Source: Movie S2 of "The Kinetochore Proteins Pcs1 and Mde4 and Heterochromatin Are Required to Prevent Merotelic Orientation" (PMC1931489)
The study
The authors work with the fission yeast Schizosaccharomyces pombe, which has three chromosomes and whose kinetochores each bind several microtubules. They ask what the kinetochore proteins Pcs1 and Mde4, and the heterochromatin flanking the centromeres, do in attaching kinetochores to spindle microtubules and in chromosome segregation.

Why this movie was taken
Most of the kinetochore work in the paper uses fixed, stained cells, so living cells were filmed to follow kinetochores over time. The cells here lack the pcs1 gene (pcs1Δ) and express Nuf2-GFP, a GFP-tagged kinetochore protein, so the bright signal reports kinetochores. Companion movies show wild-type and clr4Δ cells (clr4Δ affects centromeric heterochromatin). Single greyscale panel; there is no separate marker for microtubules, spindle poles, DNA or cell outline. There are 33 frames; no clock or scale bar is visible in the frames supplied, and the frame interval is not given in the text available.

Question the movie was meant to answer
How do the position, shape and movement of the kinetochore signals change over time in a dividing cell without Pcs1?

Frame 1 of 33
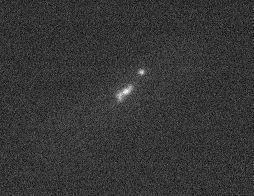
In fission yeast, three chromosomes divide on a short spindle inside an intact nucleus, and each kinetochore binds several microtubules, known from other work to be about two to four. Nuf2, marked here by GFP, belongs to the Ndc80 complex, which grips microtubule ends. Normally the centromeres cluster at the spindle pole body in interphase, scatter along the spindle in early mitosis, and bi-orient as sister pairs. At anaphase, sisters move to opposite poles as two compact groups. With several binding sites, one kinetochore can be caught by microtubules from both poles (merotely). Pcs1 and Mde4 are thought to hold neighbouring sites together so that they face one pole; the movie probes what kinetochores do without Pcs1.

This cell is probably already in mitosis, because its kinetochores are not gathered into a single interphase cluster. Most of the Nuf2 signal forms an uneven, elongated group, and a smaller, dimmer focus lies apart, roughly in line with its long axis, which is probably the spindle axis. The group likely contains several unresolved kinetochores, and the lone focus could be one kinetochore or a sister pair nearer a pole. Unaligned chromosomes before anaphase would explain this, but so would early, uneven segregation. Without pole or microtubule markers, one frame cannot establish merotely; later movement should help distinguish these.

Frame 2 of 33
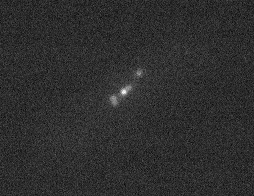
The kinetochores are spreading along the presumed spindle axis. One end of the elongated Nuf2 group has separated and moved outward, away from the lone focus, while the brightest part of the group has hardly moved. The departing kinetochores were probably pulled toward the nearer pole by shortening microtubules, while those in the middle were held by opposing pulls or had not yet been drawn to a pole.

The central signal is now a compact focus with a dimmer extension toward the lone focus. It could be two neighbouring kinetochores, a sister pair under tension, or one kinetochore stretched by microtubules from both poles, as merotely predicts. The lone focus is dimmer and only slightly closer to the centre, a change that defocus could contribute to, so it gives no clear evidence of poleward movement. Pre-anaphase movements of attached chromosomes and early anaphase with laggards both remain possible; sustained separation of the outer foci would favour anaphase.

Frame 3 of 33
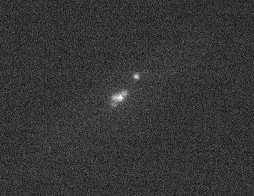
The kinetochores have regrouped, so the separation seen in the last interval did not last. The bright central focus moved toward the group that had split off, and the two now form one uneven cluster with a faint lobe at its outer edge. The outermost Nuf2 signals are no farther apart than before, which argues against steady anaphase separation. It fits better with chromosomes shuttling along a short pre-anaphase spindle, as microtubules from the two poles grow and shrink at their kinetochores.

The dimmer extension moved along with the bright central focus and still points toward the lone focus. The two are therefore probably linked, as cohesin-joined sisters or parts of one stretched kinetochore would be, although neighbouring kinetochores moving together remain possible. The lone focus is sharper and brighter again, so its earlier dimming was probably defocus. It stays apart, having shifted slightly toward the cluster. Such shuttling also occurs in normal cells, so it does not yet reveal a defect from losing Pcs1.

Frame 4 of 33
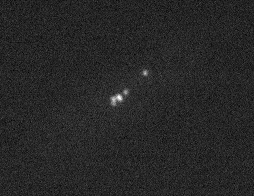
The lone kinetochore focus has moved away from the rest, probably drawn toward its nearer pole by shortening microtubules or carried there as the spindle lengthened. The gap to the cluster has widened clearly, while the clustered kinetochores have barely moved. The lone focus also shifted somewhat sideways, so the spindle may have tilted. This reverses its slight approach in the last interval, and one outward step could still be pre-anaphase shuttling.

The cluster now resolves into a bright central focus, a two-lobed outer group and a small separate focus on the side facing the lone one. That small focus is the former extension; it has scarcely moved, so sharper focus probably explains much of its separation. Its distinct spot makes one continuously stretched kinetochore less likely, but sister or neighbouring kinetochores remain possible. Most Nuf2 signal stays on one side, unlike the two balanced groups of normal anaphase, though unaligned chromosomes before anaphase would also look uneven.

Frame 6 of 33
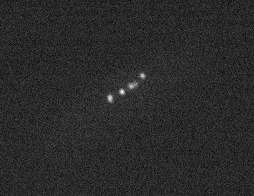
The kinetochores have spread out along the presumed spindle, still without clear anaphase. What was a lopsided cluster is now a line of four Nuf2 signals, as the small focus and bright central focus shifted toward the lone one while the outer group separated from them. The lone focus drew inward and then partly returned, so its outward step was not sustained. The outermost signals are no farther apart than before, suggesting that kinetochores were redistributed over a spindle of roughly steady length, probably by microtubules growing and shrinking from both poles.

The more evenly spread signal weakens the earlier hint of lopsided segregation. The inner signal nearest the lone focus is elongated and slightly split. It could be sisters under tension, neighbouring kinetochores or one kinetochore pulled apart by merotelic attachment. Counting the lobes gives roughly five or six signals, compatible with sister kinetochores of three chromosomes beginning to resolve, but overlap and defocus make pairing them uncertain.

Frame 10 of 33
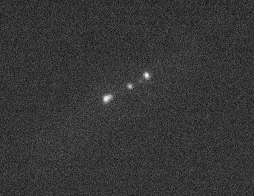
The cell has probably entered anaphase with one kinetochore lagging. The inner kinetochores were first drawn quickly outward: the bright inner focus joined the group at one end, while part of the split inner signal apparently merged with the lone focus at the other. The two end groups then moved apart steadily, unlike the earlier back-and-forth shuttling, probably as the spindle began to lengthen after cohesin was cleaved. The split signal last time was therefore more likely sisters or neighbours than one stretched kinetochore.

A dimmer Nuf2 focus stays between the groups, and a faint trail of signal intermittently reaches from it toward the formerly lone focus. Microtubules from opposite poles pulling on one kinetochore would hold it back and could stretch it this way, as merotely predicts without Pcs1. A late-separating sister pair or a delayed, correctly attached kinetochore remains possible, and the trail could be a defocused kinetochore.

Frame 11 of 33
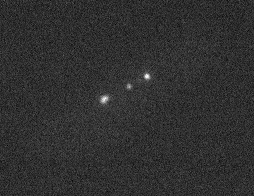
Anaphase is continuing, and the lagging kinetochore is still not following either group. The two end groups moved slightly farther apart, mostly because the larger one moved outward. This extends the earlier separation and fits a lengthening spindle. The middle Nuf2 focus shifted only a little, so its distance from both groups grew. A correctly attached kinetochore would be expected to close on its pole, so opposing pulls from both poles, as in merotely, remain a good explanation. Weak or lost attachment could also leave it behind.

The trail toward the smaller group has faded almost to background, and the laggard is a compact, slightly dimmer spot. There is therefore no clear stretching now; the trail may have been a kinetochore that joined the group or moved out of focus. The larger group is brighter and broader than the other, so the laggard may be the smaller group's missing sister, but unresolved signals prevent a reliable count.

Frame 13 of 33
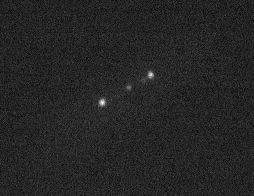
Anaphase spindle elongation is now carrying both end groups outward while the laggard stays between them. The groups are about 15% farther apart, and both have moved, whereas the middle Nuf2 focus has barely shifted and now sits nearer the midpoint. Roughly balanced pulls from the two poles, as merotely predicts, would hold a kinetochore there. A detached kinetochore could also be left behind, but its continued position on the axis fits better with one still held by spindle microtubules.

The larger group has tightened from a broad, two-lobed signal into a compact spot, probably as its kinetochores gathered at their pole. The laggard is dimmer, from defocus, bleaching or its Nuf2 being spread out. A faint focus also trails just inside the smaller group, in line with the laggard, so the earlier trail had not simply joined that group. It may be a second late kinetochore or part of a stretched one; no continuous link is visible.

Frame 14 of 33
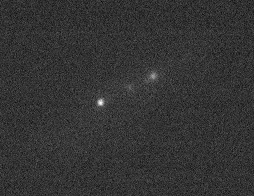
Anaphase elongation continues, with the laggard still held between the two groups. The end groups are about 6% farther apart and both moved outward, while the middle Nuf2 focus shifted only slightly toward the smaller group. Its gaps to both groups widened, so neither pole is winning it. That still fits opposing merotelic pulls, though a weakly attached or passively stranded kinetochore would behave similarly over one step.

The laggard and the smaller group both became dimmer and more diffuse, while the larger group stayed compact and bright. This graded change suggests that the spindle tilted, taking that end out of focus, rather than that kinetochores lost Nuf2. The laggard's fading therefore cannot be read as stretching or detachment, and defocus becomes a likelier reason for its earlier dimming. The faint focus inside the smaller group is now only a haze on its inner side; it may have moved closer to the group or simply blurred into it.

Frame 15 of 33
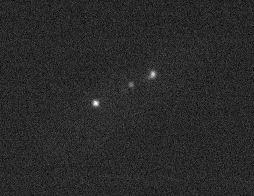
The anaphase spindle is still lengthening, but the laggard is no longer evenly placed: it has begun to shift toward the smaller group. The end groups are about 8% farther apart, mostly because the larger one moved outward. The middle Nuf2 focus moved the other way, so its gap to the smaller group shrank by roughly a tenth while its gap to the larger one grew by about a fifth. If merotelic, it may now have more, or stronger, microtubule attachments on the smaller group's side. One step, starting from a blurred focus, cannot rule out a brief fluctuation or a late but correct attachment.

The laggard and smaller group have both sharpened and brightened, which supports the earlier reading that they had been out of focus and had not lost Nuf2. The laggard is compact, with no clear stretching. The haze beside the smaller group is now a shoulder on its inner edge, so that late kinetochore has probably nearly joined its pole.

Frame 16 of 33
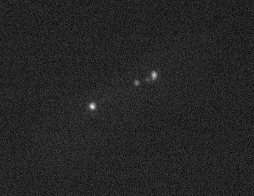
The laggard is now being drawn toward the smaller group's pole, so last interval's shift was not a one-step fluctuation. The end groups are again about 8% farther apart, but the laggard moved several times farther than the smaller group did, closing that gap by about a fifth while the gap to the larger group grew by about a quarter. A passively stranded kinetochore would not be expected to catch up with its pole, so shortening microtubules probably pull it. Either a merotelic kinetochore has lost or is being outcompeted for its attachments to the far pole, or a late kinetochore has attached correctly. The laggard's compact Nuf2 spot shows no stretch that would favour merotely.

The shoulder on the smaller group has become a faint separate focus, so my reading that this late kinetochore had nearly joined its pole was premature. The group itself is elongated across the spindle axis, suggesting that its kinetochores are not yet tightly gathered, whereas the larger group remains compact.

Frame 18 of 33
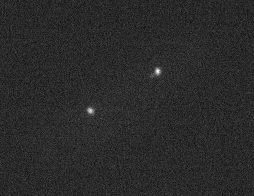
The laggard has reached the smaller group's pole region, so chromosome separation now looks nearly complete. It covered more than half of the remaining gap in a single step, much faster than before, as though little resistance from the far pole remained. A merotelic kinetochore whose far-pole microtubules had let go would behave this way, and so would a late kinetochore attached only to the near pole. The spindle meanwhile kept lengthening, with the end groups about 13% farther apart.

The laggard first came to lie beside the smaller group as a distinct Nuf2 focus, then most of that signal apparently merged with the group, which is now brighter and more compact. A faint focus remains on its inner side; it could be the earlier late kinetochore or part of the laggard, since the two can no longer be told apart. The two groups now look similarly bright, which fits the laggard being the smaller group's missing sister, but overlap and focus changes prevent confirming an equal three-to-three split.

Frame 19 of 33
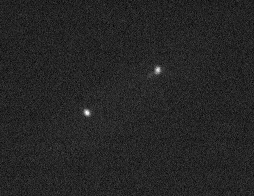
Anaphase spindle elongation continues, but a small amount of kinetochore material still has not fully joined the pole that received the laggard. The end groups are about 6% farther apart, mostly because the larger one moved outward. Both remain compact, so most kinetochores appear gathered near their poles.

The faint Nuf2 signal inside the smaller group did not follow it outward. It has become a dim streak along the spindle axis, pointing toward the far pole, and its centre lies slightly farther from the group. A residual merotelic attachment could be pulling part of a kinetochore backward, as expected if Pcs1 normally holds its microtubule-binding sites together. However, the signal is close to background, so a late kinetochore blurred by defocus or movement would look similar. The larger group brightened without gaining a visible focus, probably through better focus, so relative brightness remains a poor guide to whether segregation was equal.

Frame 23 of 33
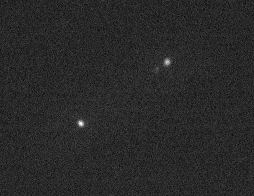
Anaphase spindle elongation is moving the two kinetochore groups apart, a total of about 28% over this interval, and the pace is rising: the gain per step grew by nearly half from the first step to the last. In fission yeast, this phase is known to be driven mainly by antiparallel microtubules growing and sliding apart at the spindle midzone, with the kinesin Klp9 promoting both (PMC8205488). Both groups stay compact, so the residual late material is not visibly slowing the spindle. In the last step the axis also swings by a few degrees, perhaps as the long spindle pivots in the cell.

The faint Nuf2 signal inside the smaller group is still separate, but it has travelled outward with that group, lagging only enough to widen the gap by about a quarter to a third. This weakens my earlier suggestion that it was being pulled backward: it is probably tethered mainly to the near pole. After several frames as a dim streak along the spindle axis, it is now a small round focus, with no clear stretching. A late kinetochore, perhaps with a residual far-pole attachment, or detached Nuf2-bearing material remains possible; it looks too dim to identify confidently.

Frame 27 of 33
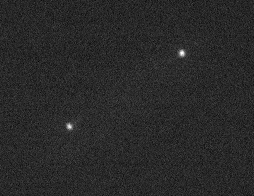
Anaphase spindle elongation carries the two kinetochore groups about 27% farther apart. They gain a similar distance at each step, so the midzone is probably still sliding and growing its microtubules without slowing. Both groups remain compact and move outward, showing that their kinetochores stay gathered near the poles.

The faint Nuf2 focus inside the formerly smaller group travels outward with it whenever it can be seen, the gap widening only by about a tenth while the spindle grows much more. This further weakens the idea of a strong residual pull from the far pole. The focus is probably a late kinetochore, or a fragment of Nuf2-bearing material, held mainly by the near pole.

It can no longer be made out at the end, but it had already faded once and returned, so defocus or bleaching could hide it. As it disappears, a separate, very faint haze becomes detectable on the inner edge of the opposite group, which had shown no lasting trailing signal since it tightened. It cannot be the same material, because it lies at the other pole. Complete segregation is not established.

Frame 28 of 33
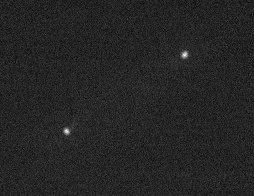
Anaphase spindle elongation continues without obvious slowing, as the two kinetochore groups move about 5% farther apart, close to the average gain per step in the last interval. The midzone is therefore probably still growing and sliding microtubules. The axis keeps its angle while both groups share a sideways shift, so the whole spindle or cell probably drifted. One group's larger displacement therefore need not mean a stronger pull from its pole. Both groups remain single compact Nuf2 spots, their kinetochores still gathered near the poles.

Faint Nuf2 haze now lies inside both groups. Beside the group that received the laggard it is broad and barely above background, roughly where the late focus last trailed, so that material has probably blurred and not yet merged. The clearer haze is beside the opposite group, close to it and slightly off the spindle axis, which does not suggest a taut link to the far pole. It could be a late kinetochore of that group, detached Nuf2-bearing material, or signal revealed by a change of focus.

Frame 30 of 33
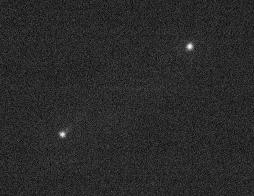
Faint kinetochore material is still trailing while the spindle keeps elongating, but it now shows best at the pole opposite the one that received the laggard. The Nuf2 haze there moved outward with its group, brightened and became a dim shoulder on the group's inner edge, with the gap perhaps a quarter smaller. Shortening microtubules from that pole could draw in a late kinetochore this way, and a dominant far-pole pull is unlikely. Detached Nuf2-bearing material carried along is still possible, and the signal is faint enough that focus could change both its brightness and its apparent position. The late material that had trailed the laggard's group can no longer be made out, which may mean merging, defocus or bleaching.

The groups moved about 10% farther apart, in two nearly equal steps, so midzone sliding and growth probably continue without slowing. The group that received the laggard moved farther, but spindle or cell drift could explain this. Both main groups stay compact, although trailing signal has now been seen at each pole, so clean segregation is not confirmed.

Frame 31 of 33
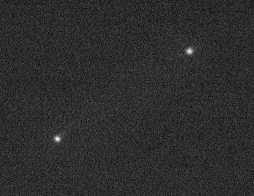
Anaphase spindle elongation continues, but this step is smaller: the kinetochore groups move only about 2.5% farther apart, roughly half the recent gain per step. Midzone sliding and growth may be starting to slow as the spindle nears its full length, although one short step, or a slight tilt of the spindle out of the focal plane, would look the same. Both groups also share a sideways shift, so the whole spindle or cell probably drifted again. Each group remains a single compact Nuf2 spot.

The trailing Nuf2 material has not clearly merged with its group, the one opposite the laggard's pole. The dim shoulder is now fainter and more diffuse, but it stays at about the same distance on the group's inner side. It therefore still travels outward with the group, as expected if it is held mainly on that side, though it was not drawn closer in this step. Defocus could explain the fading, and a weak residual far-pole attachment cannot be excluded.

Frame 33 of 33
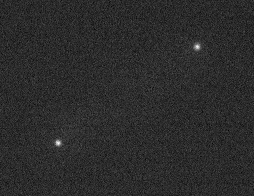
Anaphase spindle elongation continues to the end of the movie, so the small step before was not a stop. The kinetochore groups move about 7% farther apart, roughly 4% and then 3%. These gains are still mostly below the earlier pace, so midzone sliding and growth may be easing, though tilt could contribute. Both groups remain compact Nuf2 spots, and the spindle has not visibly collapsed or disassembled.

The trailing Nuf2 material at the pole opposite the laggard's briefly appears as a close shoulder on its group, then only as a very faint, diffuse haze; a similar weak haze lies inside the other group. It may have joined the pole or simply left focus, and it has faded and returned before, so merging remains unproven.

Overall, this pcs1Δ cell first shuttled its kinetochores, then entered anaphase with a laggard that stalled before moving quickly to one pole. Faint late material trailed first that pole's group and later the opposite one. Merotely followed by loss of far-pole attachment explains the laggard well, but late correct attachment remains possible. Two similar final spots do not prove equal segregation.

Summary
Fission yeast kinetochores bind several microtubules, and Pcs1 is thought to keep those binding sites facing one pole. Nuf2-GFP follows the kinetochores in this pcs1Δ cell. Times are frame numbers, because the frame interval is unknown.

In frames 1–6 the kinetochores shuttled and regrouped along a short spindle, probably as microtubules from both poles grew and shrank. The distance between the outermost signals fluctuated by about a third without a steady climb. From frame 7 two end groups separated steadily, suggesting anaphase, with one kinetochore lagging between them. It stayed almost still through frame 14 while both groups moved outward. In frames 15–16 it moved toward the initially smaller group, and it reached that group by frames 17–18. Fainter Nuf2 material, already separate from the laggard, trailed inside that same group until about frame 26. From about frame 27 a different faint haze trailed inside the opposite group.

From frame 10 to 33 the groups moved about 3.7-fold farther apart, probably driven by midzone microtubule sliding and growth. They finished as two compact spots, which does not prove equal segregation.

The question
Partly answered. The kinetochores' changing position and movement are clear: shuttling (frames 1–6), a stalled laggard (frames 7–14), its poleward movement (frames 15–18), then elongation with two compact groups (frames 19–33). Their shape is less clear. The split signal in frame 6, the trail in frames 7–10 and the dim streak in frames 19–22 could reflect stretching, but neighbouring or defocused kinetochores explain them too, and the laggard was a compact spot in frames 11 and 15–16.

Merotely, later resolved, explains the stall and release well. Late correct attachment remains possible, because microtubules and poles were unlabelled. In the companion films, the wild-type cell also shuttles its kinetochores but splits them into two compact groups with no laggard or lasting trailing signal, while a second pcs1Δ cell keeps faint foci between its groups for many frames. The lag therefore fits the mutation, but so few cells cannot prove the cause. Later work cites laser microsurgery as evidence for merotely in cells lacking Pcs1 (listed in PMC6823300).

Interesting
1. Elongation sped up gradually. The pace in frames 23–27 was about twice that in frames 10–15, but it kept rising well after the laggard reached its pole and did not jump at its release, then eased in frames 30–33. In the wild-type companion the pace was roughly steady once the groups had split. Opposing pulls on a merotelic kinetochore might brake the spindle, but normal variation or tilt could do the same. Low confidence in braking. Test: compare pole-to-pole speed in many cells with and without laggards, then cut the laggard's microtubules with a laser.

2. The laggard was released during elongation and moved quickly to one pole. Elongation may help break weaker far-pole attachments, as other fission yeast work suggests. The movement is clear; the cause is moderately uncertain. Test: slow elongation by removing Klp9, which is known to reduce its speed (PMC6391065), and measure how long laggards persist, with microtubules and poles labelled.

3. Faint Nuf2 material trailed first the group that received the laggard and later the opposite group. These are separate signals at different poles; they could be late kinetochores, fragments of them, perhaps even from separated sisters, or detached Nuf2. Low confidence in identity, because both are near background. Test: three-dimensional imaging with a centromere DNA tag and a second kinetochore protein.

